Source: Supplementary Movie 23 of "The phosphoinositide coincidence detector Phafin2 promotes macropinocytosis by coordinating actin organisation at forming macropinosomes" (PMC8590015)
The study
The authors use live imaging of cultured human cells to ask what Phafin2, a protein with a PH and a FYVE domain that bind phosphoinositide lipids, does in macropinocytosis (the uptake of extracellular fluid into large vesicles), and how it relates to the actin cytoskeleton.

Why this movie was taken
It tests the effect of acutely placing wild-type Phafin2 at the plasma membrane. Cells (probably hTERT-RPE1; the line is not named for this movie) were transfected with Phafin2-GFP-FKBP (green) and the membrane anchor Lyn-FRB-mCherry (most likely the red channel). Rapamycin (250 nM) links FKBP to FRB and so is meant to bring Phafin2 to the anchor; yellow means both signals overlap. The moment of addition is not stated. Single panel, deconvolved fluorescence, one image every 5 s; the printed clock runs from 0 to 1800 s. Scale bar 10 µm. Actin is not labelled according to the methods.

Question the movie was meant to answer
When Phafin2 is forced to the plasma membrane, does anything about the cell change, and if so what, where and how soon?

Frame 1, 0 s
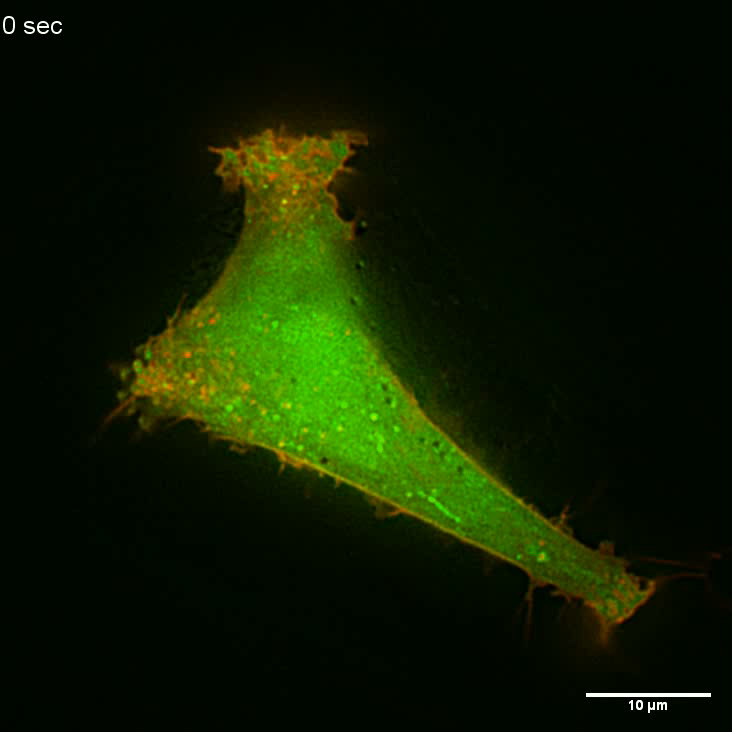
Phafin2 in this cell is still mostly a free cytosolic protein, with a smaller pool on vesicles, so the system appears to be at or near its uncoupled baseline. Its signal fills the cell body, and small spots, a few tiny rings and one thin tubule in the narrow extension stand out against it. These are probably endosomes, since in other work FYVE domains dock on PI3P-rich endosomal membrane while PH domains read other phosphoinositides.

Lyn-FRB, held in the membrane by its lipid anchor, outlines the cell edge, its fine spikes and the ruffled or folded membrane at the three ends. It also marks vesicles crowded in the left-hand protrusion, probably internalised plasma membrane, so rapamycin could draw Phafin2 to some endosomes as well as to the surface.

Normally, macropinocytosis begins when actin pushes membrane into ruffles that close around fluid; the new vesicle must then shed its actin coat and move inward. Rapamycin will test whether Phafin2 at the membrane is enough to alter the cell surface or this process. Overlap along the edge is already faintly present, but thin cytoplasm beside the membrane could produce it, so recruitment cannot be judged yet. The few dark, signal-free vacuoles are of unknown identity.

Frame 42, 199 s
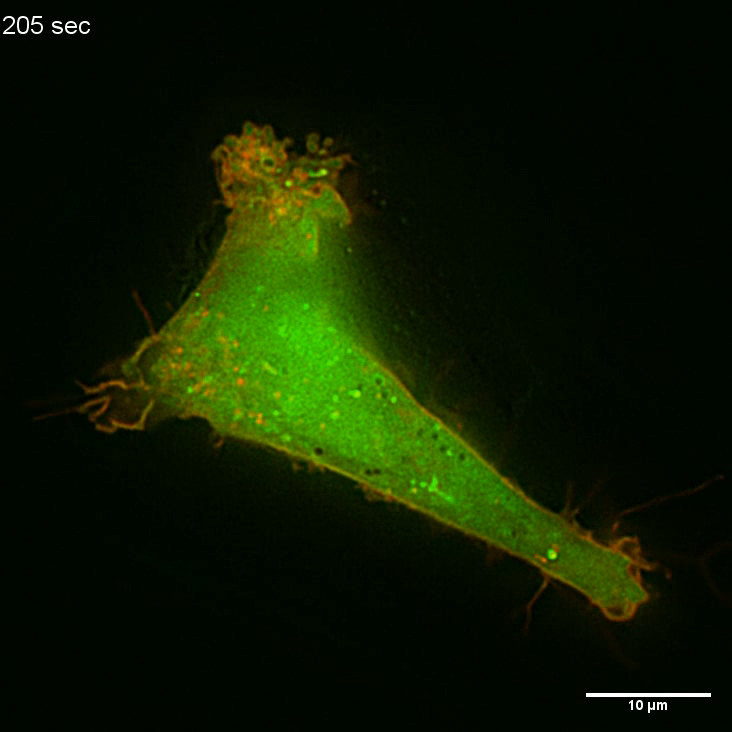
The cell is actively remodelling its surface at all three ends while most Phafin2 remains cytosolic, so this looks like ongoing ruffling, not yet a clear response to recruitment. Phafin2 has neither drained from the cell body nor built up along the smooth flanks, which suggests rapamycin is absent or has barely acted.

At the upper end, Phafin2 briefly coats a membrane loop: two small rings at 30 s open into an elongated loop by 45 to 50 s, which folds on itself and loses its Phafin2 by about 85 s. Such a transient coat would fit a nascent macropinosome that is squeezed and collapses (guess), since in other work Phafin2 first binds macropinosomes just after scission (PMC8325962). Another dark-centred compartment opens nearby at about 115 s and is a closed-looking ring about 1 µm across from 125 to 205 s. Lyn outlines it strongly and Phafin2 only weakly, so it is either an unsealed cup or a very young macropinosome.

The left protrusion throws out curling membrane folds from about 100 to 135 s, which by 205 s are long, looping sheets and spikes. Actin polymerisation probably drives them, though actin is unlabelled. Phafin2 stays on mobile vesicles and on the tubule in the extension, which now looks branched.

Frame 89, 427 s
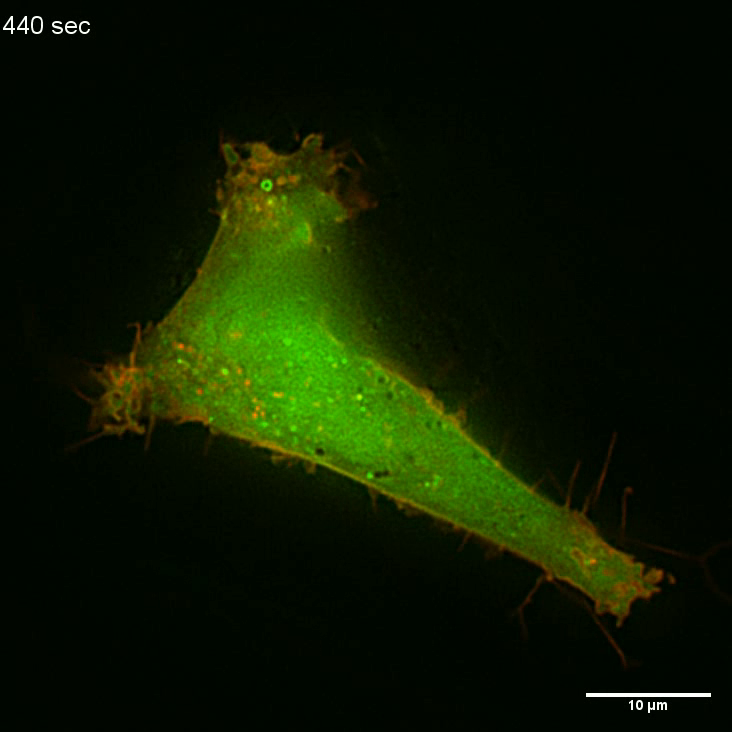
A vesicle at the upper end gains Phafin2 in two waves, which strongly suggests a newly sealed and then maturing macropinosome. The ring noted earlier turns from Lyn-dominated to Phafin2-rich between about 215 and 235 s, dims again by about 315 s, then brightens beyond the first peak by 385 s and stays bright to 440 s. Meanwhile its wall-to-wall diameter shrinks from about 1 to 0.65 µm, its Lyn signal falls and it moves inward. In other work Phafin2 binds macropinosomes in just these two phases, first directly after scission and later as they acquire endosomal identity (PMC8325962). By that reading this vesicle sealed near 215 s, although closure itself was not resolved, and the lasting coat reports PI3P. Capture by Lyn is unlikely, because the anchor signal on the ring falls while Phafin2 rises.

The surface keeps turning over. The left protrusion's long loops collapse into a compact cluster by 245 s, then spread into a tangle of spikes and short folds, while the upper end loses much of its dense folding. Phafin2 still fills the cytosol and the flanks gain no clear rim, so bulk recruitment is not evident by 440 s. The extension's branched tubule has broken up or left the focal plane.

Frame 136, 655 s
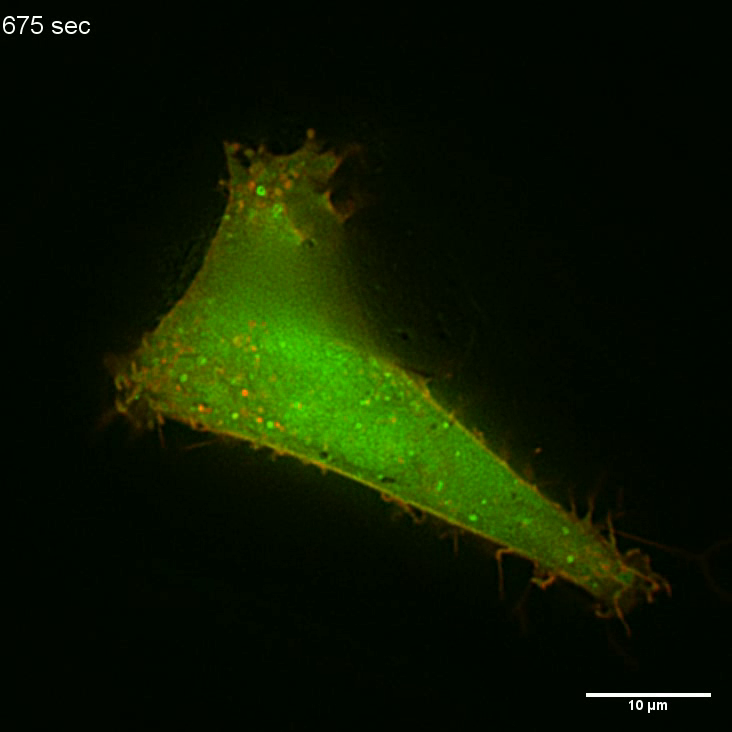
Phafin2 remains largely cytosolic, with a steady endosomal pool. The coated vesicle at the upper end stays rich in Phafin2 from 440 to 675 s, moves only about half a micrometre and slowly fills in its dark lumen as it becomes more compact. Such a long-lived coat suits stable FYVE binding to PI3P better than a brief recruitment during closure, and supports its reading as an internalised, maturing macropinosome.

The number of Phafin2 spots in the cell body hardly changes, so the pool is being moved and remodelled more than enlarged. Behind the left protrusion, two Phafin2-positive vesicles approach each other, touch by about 595 s and look like one body at about 625 s, but a two-lobed outline returns by 635 to 640 s. They may dock without fusing. Small rings and spots elsewhere could be newly internalised vesicles acquiring PI3P, or existing endosomes that moved into focus. Most remain distinct from the Lyn-rich vesicles, which argues against capture by the anchor.

The left protrusion's tangle of folds shrinks from about 560 s to a few short curls by 675 s, probably as its actin support disassembles. Without a clear Phafin2 rim along the flanks, this retraction still looks like ordinary ruffle turnover.

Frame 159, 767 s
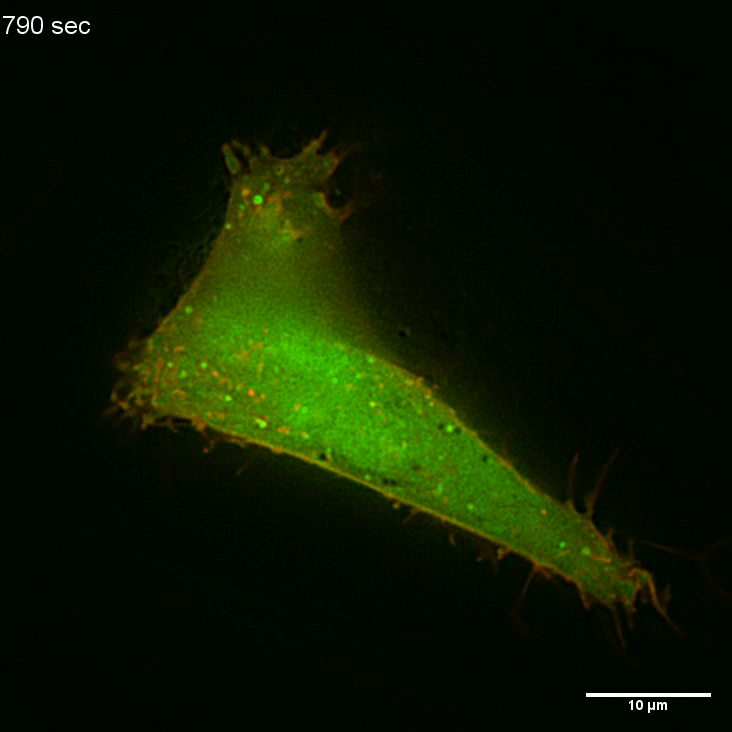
The cell continues its ordinary membrane traffic, and Phafin2 is still not measurably redistributed to the surface. The cytosol keeps its strong signal and the flanks gain no clear rim from 675 to 790 s, so either rapamycin has not yet acted or any recruited fraction is too small to see.

The coated vesicle at the upper end keeps its Phafin2 while it drifts about a micrometre inward and becomes more compact, its dark lumen barely resolved by 790 s. It may be losing fluid as it matures, though a small focal shift would look similar. Nearby, a fainter ring outlined by both proteins is visible from about 750 s; it could be a younger macropinosome, but no closure was seen.

A vesicle behind the left protrusion, near the lower flank, carries both signals. This slightly weakens the earlier separation of Phafin2 and Lyn pools, although ordinary endosome mixing or close neighbours could explain it.

The left protrusion re-extends spikes by 695 s, then pulls back into short folds, so its actin-driven turnover probably continues.

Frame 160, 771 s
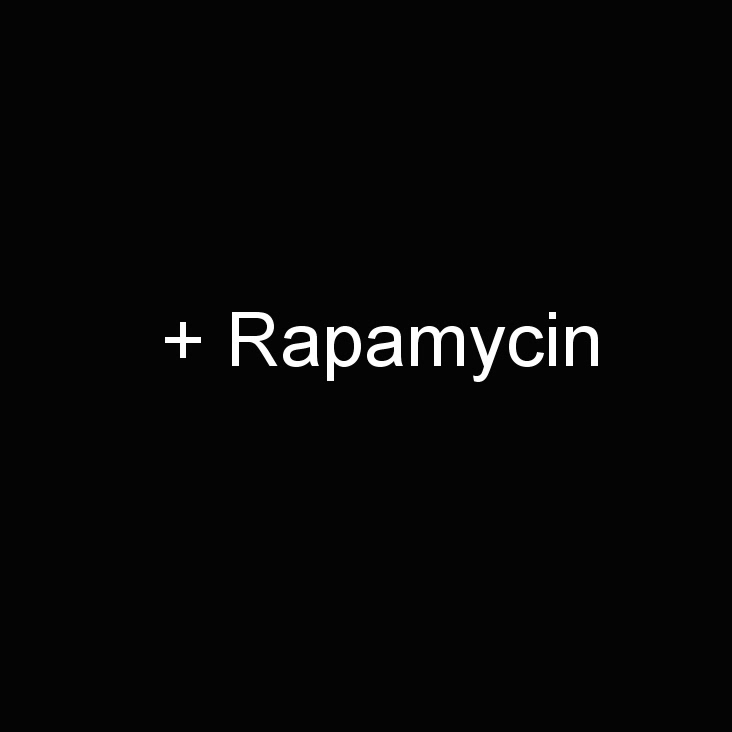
Rapamycin enters the system here: a title card replaces the cell just after the 790 s image, so no cellular response can be read from this frame. Everything up to 790 s was therefore almost certainly the untreated baseline. The ruffle turnover, the Phafin2-coated vesicle at the upper end and the vesicle carrying both markers arose without induced FKBP–FRB coupling, which rules out the earlier suggestions that the drug might already be acting or that Lyn capture explained the coat.

At that baseline, Phafin2 is mostly cytosolic with an endosomal pool, and the smooth flanks carry a thin Lyn-marked rim with only faint overlap. Rapamycin crosses membranes readily, and in other cells such dimerisation usually moves a cytosolic partner to the surface within seconds to a few minutes. If it works here, the cytosol should dim as the edge gains Phafin2. Any change in ruffles or vesicles must exceed the vigorous turnover already seen.

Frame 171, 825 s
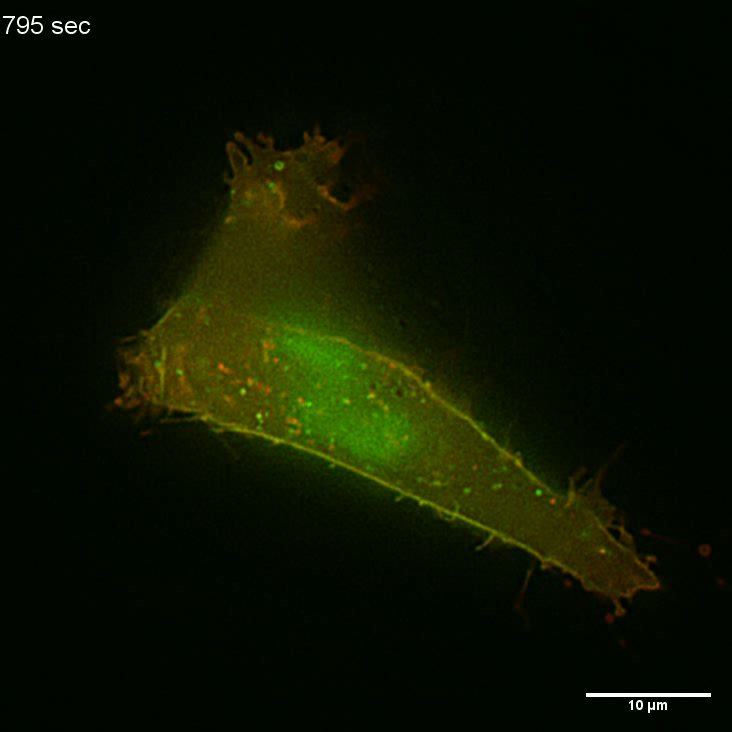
Rapamycin coupling has moved Phafin2 onto the plasma membrane. In the first image after addition (795 s on the clock), the smooth flanks carry a continuous thin rim where Phafin2 overlaps Lyn. Along the lower flank, Phafin2 in the rim rises from about 0.9 to 1.5 times that of the neighbouring cytoplasm, mainly because the cytoplasmic signal has dropped by about 40%, while Lyn keeps its contrast. This is what FKBP–FRB binding should do as it drains the soluble pool. The mixed haze over the cell body probably includes upper and lower membrane. The clock advances only 5 s, but the cell has shifted by about 0.7 µm and its vesicles and protrusions have rearranged far more than in any 5 s step at baseline. An unrecorded pause of perhaps a minute is therefore likely, and the speed of recruitment is unknown.

A lobed central region keeps strong Phafin2; it is probably the nucleus, where fusion protein would be out of the anchor's reach and leave slowly. Phafin2 also stays on endosomes, consistent with lipid-bound protein exchanging more slowly, while many Lyn-rich vesicles gain little. The bright coated ring near the upper margin lies where the younger, double-marked ring was, so it may be that vesicle maturing.

The ends do not yet carry rows of closed loops, so recruitment precedes any clear shape response.

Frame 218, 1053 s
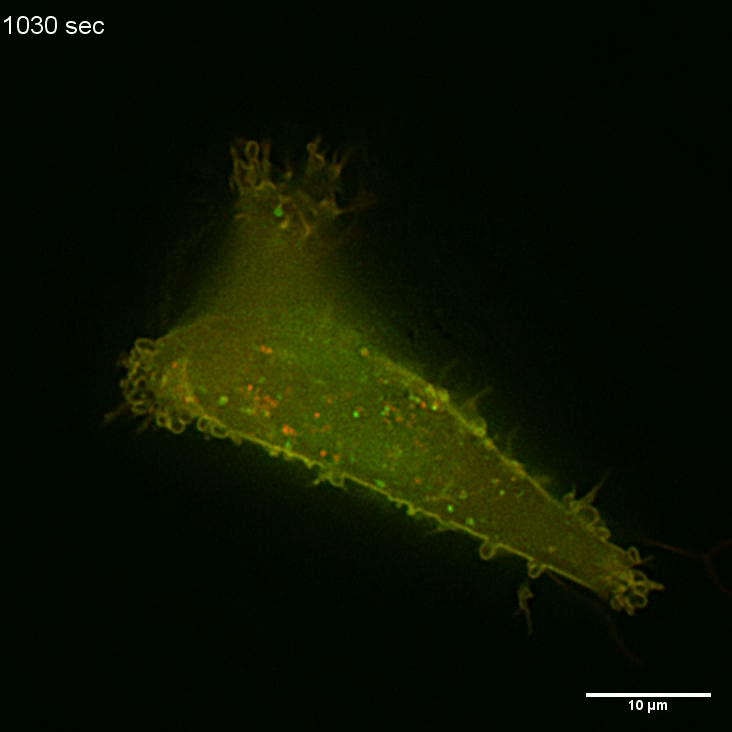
The cell now retracts as well as reshaping its surface, with Phafin2 held at the plasma membrane. The front of the upper end pulls in by roughly 2 to 3 µm between 795 and 1030 s and that lobe loses about a quarter of its in-plane area, several times faster than its slow baseline withdrawal. The flank between the upper and left ends recedes too and leaves faint strands behind, probably retraction fibres. Its edge blurred at once at 795 s, so a change of focus adds to the effect there.

Closed loops 1–2 µm across appear at the right end by about 865 s and at the left end by 875 to 915 s, then along the previously smooth flanks and at the upper end's tips by 950 to 1030 s. They trail recruitment by at least 70 s on the clock. Both markers line them; they could be blebs, where membrane detaches from a weakened actin cortex, or curled ruffles. Direct effects of rapamycin cannot be excluded without a control.

The central Phafin2 excess halves by about 890 s while the nearby cytoplasm stays constant, favouring slow nuclear export and capture at the membrane over bleaching. At the upper end, two coated vesicles meet by 990 s but are still separate at 1000 s; one then blurs away, so loss of focus is likelier than fusion.

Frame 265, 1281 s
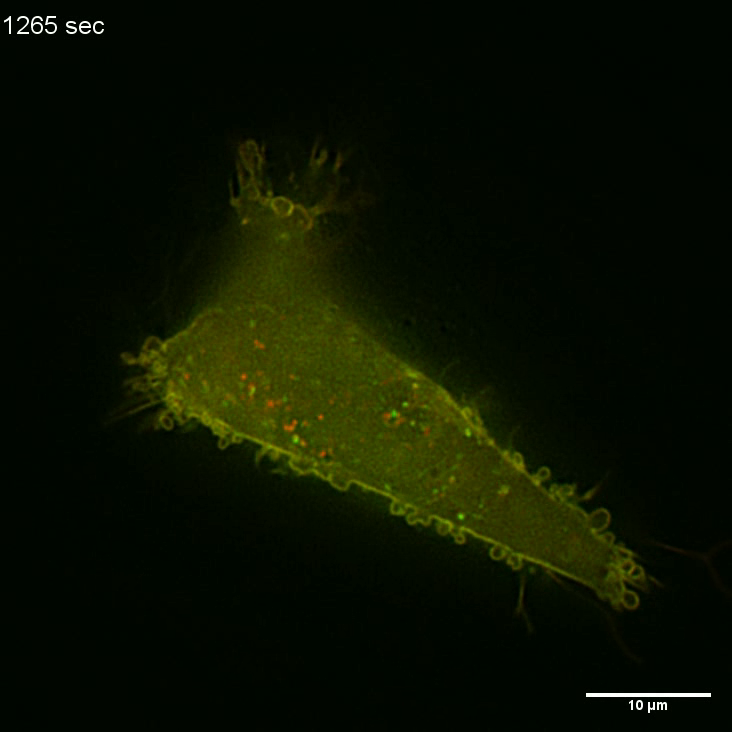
The Phafin2-bound surface stays in a rounded, looping state, so this is a sustained response and not a brief pulse after recruitment. Along both flanks, scattered bumps and short spikes give way to rows of closed loops about 1–1.5 µm across by 1265 s. At the upper end, which already had loops at its tips, round loops also form along its base by about 1165 s. Individual loops rarely keep their shape over 40 s, which points to continual formation and loss. Their roundness and turnover lean toward blebs, with Phafin2 probably weakening the actin cortex or its membrane attachment, but curled ruffles remain possible. No loop is seen moving inward as a macropinosome.

Retraction slows but does not reverse. The front of the upper end draws in by about another micrometre, the left end's body edge also moves inward, and thin strands stay behind on the substrate side of the receding flank. Withdrawal of the cell body and loop formation therefore proceed together, as expected if contractile tension acts on weakened attachments (guess).

The central Phafin2 pool has nearly levelled with its surroundings, as expected if the nucleus is almost drained. Phafin2-positive endosomes persist. At the upper end a vesicle carrying both markers brightens from about 1040 s and fades after 1115 s; mixing of endosomal and surface membrane or focal drift could each explain it.

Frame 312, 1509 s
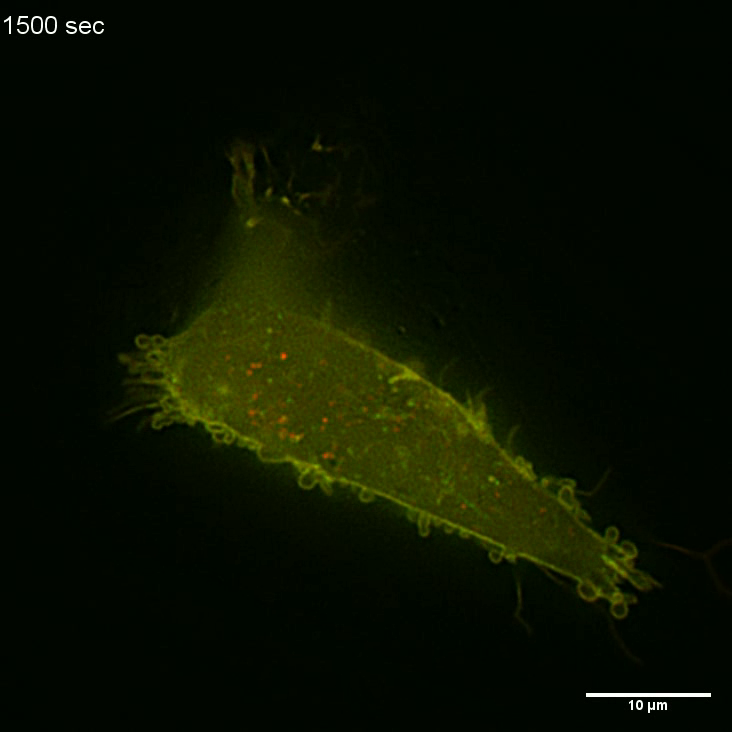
Loop formation has reached a steady state, but the cell continues to retract. Loops keep forming and disappearing without growing much in size or reach along the flanks from 1265 to 1500 s. On the lower flank near the left end, for example, a bump swells into a round loop about 1.5 µm wide by 1455 to 1470 s, then gives way to smaller ones by 1490 to 1500 s. This swelling and loss leans toward blebs, with the cortex repeatedly yielding and recovering, though actin is unseen.

Meanwhile the upper lobe loses roughly another fifth of its in-plane area. By about 1420 s its round loops are gone, leaving strands and spots around a hazy core, and from about 1455 s a sharp membrane edge begins to show across its base. The lobe is probably withdrawing and lifting out of the plane, with some focal drift possible. The straight spikes at the left end keep their outer positions while the body edge creeps inward, so they are more likely retraction fibres than new actin-driven protrusions. A short fold rich in both markers appears just inside the upper-right flank by 1460 to 1500 s.

Phafin2-positive endosomes appear mostly as small, dim spots with a faint branched tubule in the right half, still largely apart from Lyn-rich vesicles. No macropinosome is seen closing.

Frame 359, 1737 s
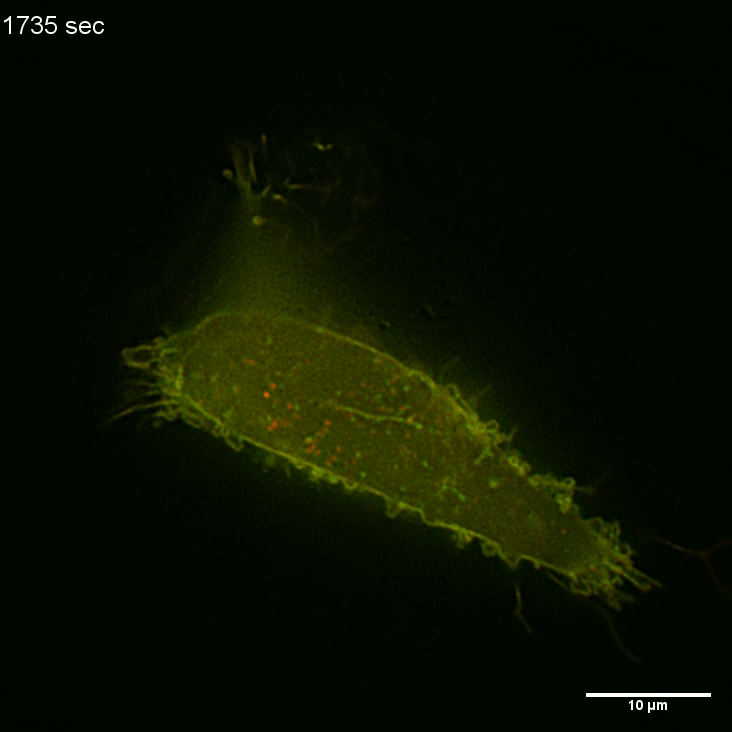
The Phafin2-bound surface is still remodelling about 15 minutes after rapamycin, with no sign of recovery to smooth flanks. An elongated, round-tipped loop 2–3 µm long rises from the upper-right flank by 1580 s and has largely collapsed by 1615 s. By 1735 s many round loops on the lower flank and at the right end have given way to lower, crumpled folds. This mixture weakens the lean toward simple blebs: folding membrane may contribute, or blebs may be collapsing.

Retraction goes on. The membrane edge across the base of the upper lobe sharpens into a continuous arc, the lobe beyond it dims to haze and strands, and the left end's body edge draws in by nearly another micrometre behind its stationary spikes. The cell is becoming a compact spindle, probably thicker in its centre.

A linear structure carrying both markers appears inside the cell outline, faint at about 1660 s and clear by 1680 s, and lengthens from about 4–5 to 7 µm by 1735 s. It could be a fold of the upper or lower plasma membrane, or a tubule drawn from it; one focal plane cannot tell.

Phafin2-rich, Lyn-poor branched tubules persist in the right half. A small ring with both markers at the base of the upper end from about 1640 s is of uncertain origin, and no macropinosome closure is seen.

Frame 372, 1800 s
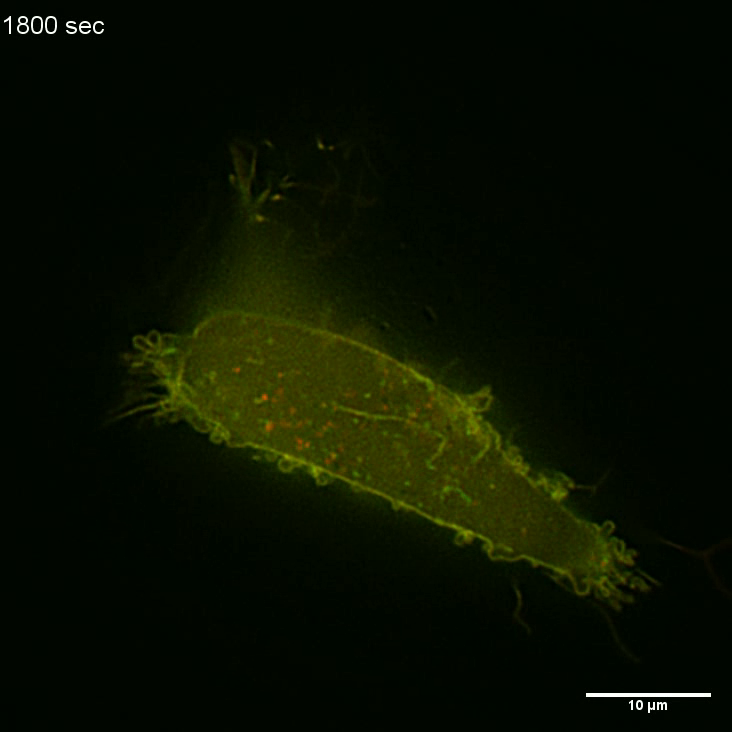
The Phafin2-bound surface ends the movie still swelling and collapsing, and two well-resolved events restore the lean toward blebs. On the lower flank near the left end, a bump at 1755 s becomes a smooth, round loop about 2 µm wide by 1765 s, then gives way to small crumpled loops by 1790 s. On the upper-right flank, a similar balloon rises by 1780 s, rounds up at 1790 s and crumples by 1800 s. Smooth inflation followed by wrinkling would fit local cortex failure and repair, so the previous note's crumpled folds may be collapsed blebs. Without an actin marker, this remains an inference.

The internal line persists, with a fainter continuation that hooks downward by 1790 to 1800 s, suggesting connected folds or tubules. Phafin2-rich tubules also survive.

Overall, recruitment was followed within about two minutes on the clock by sustained, cell-wide blebbing-like remodelling, and over the same period the cell pulled in its upper and left ends. In this plane its footprint is about a fifth smaller than just before rapamycin, mostly from loss of the upper lobe. No macropinosome closure is visible after addition. One cell without an anchor-only control cannot establish that Phafin2 caused these changes.

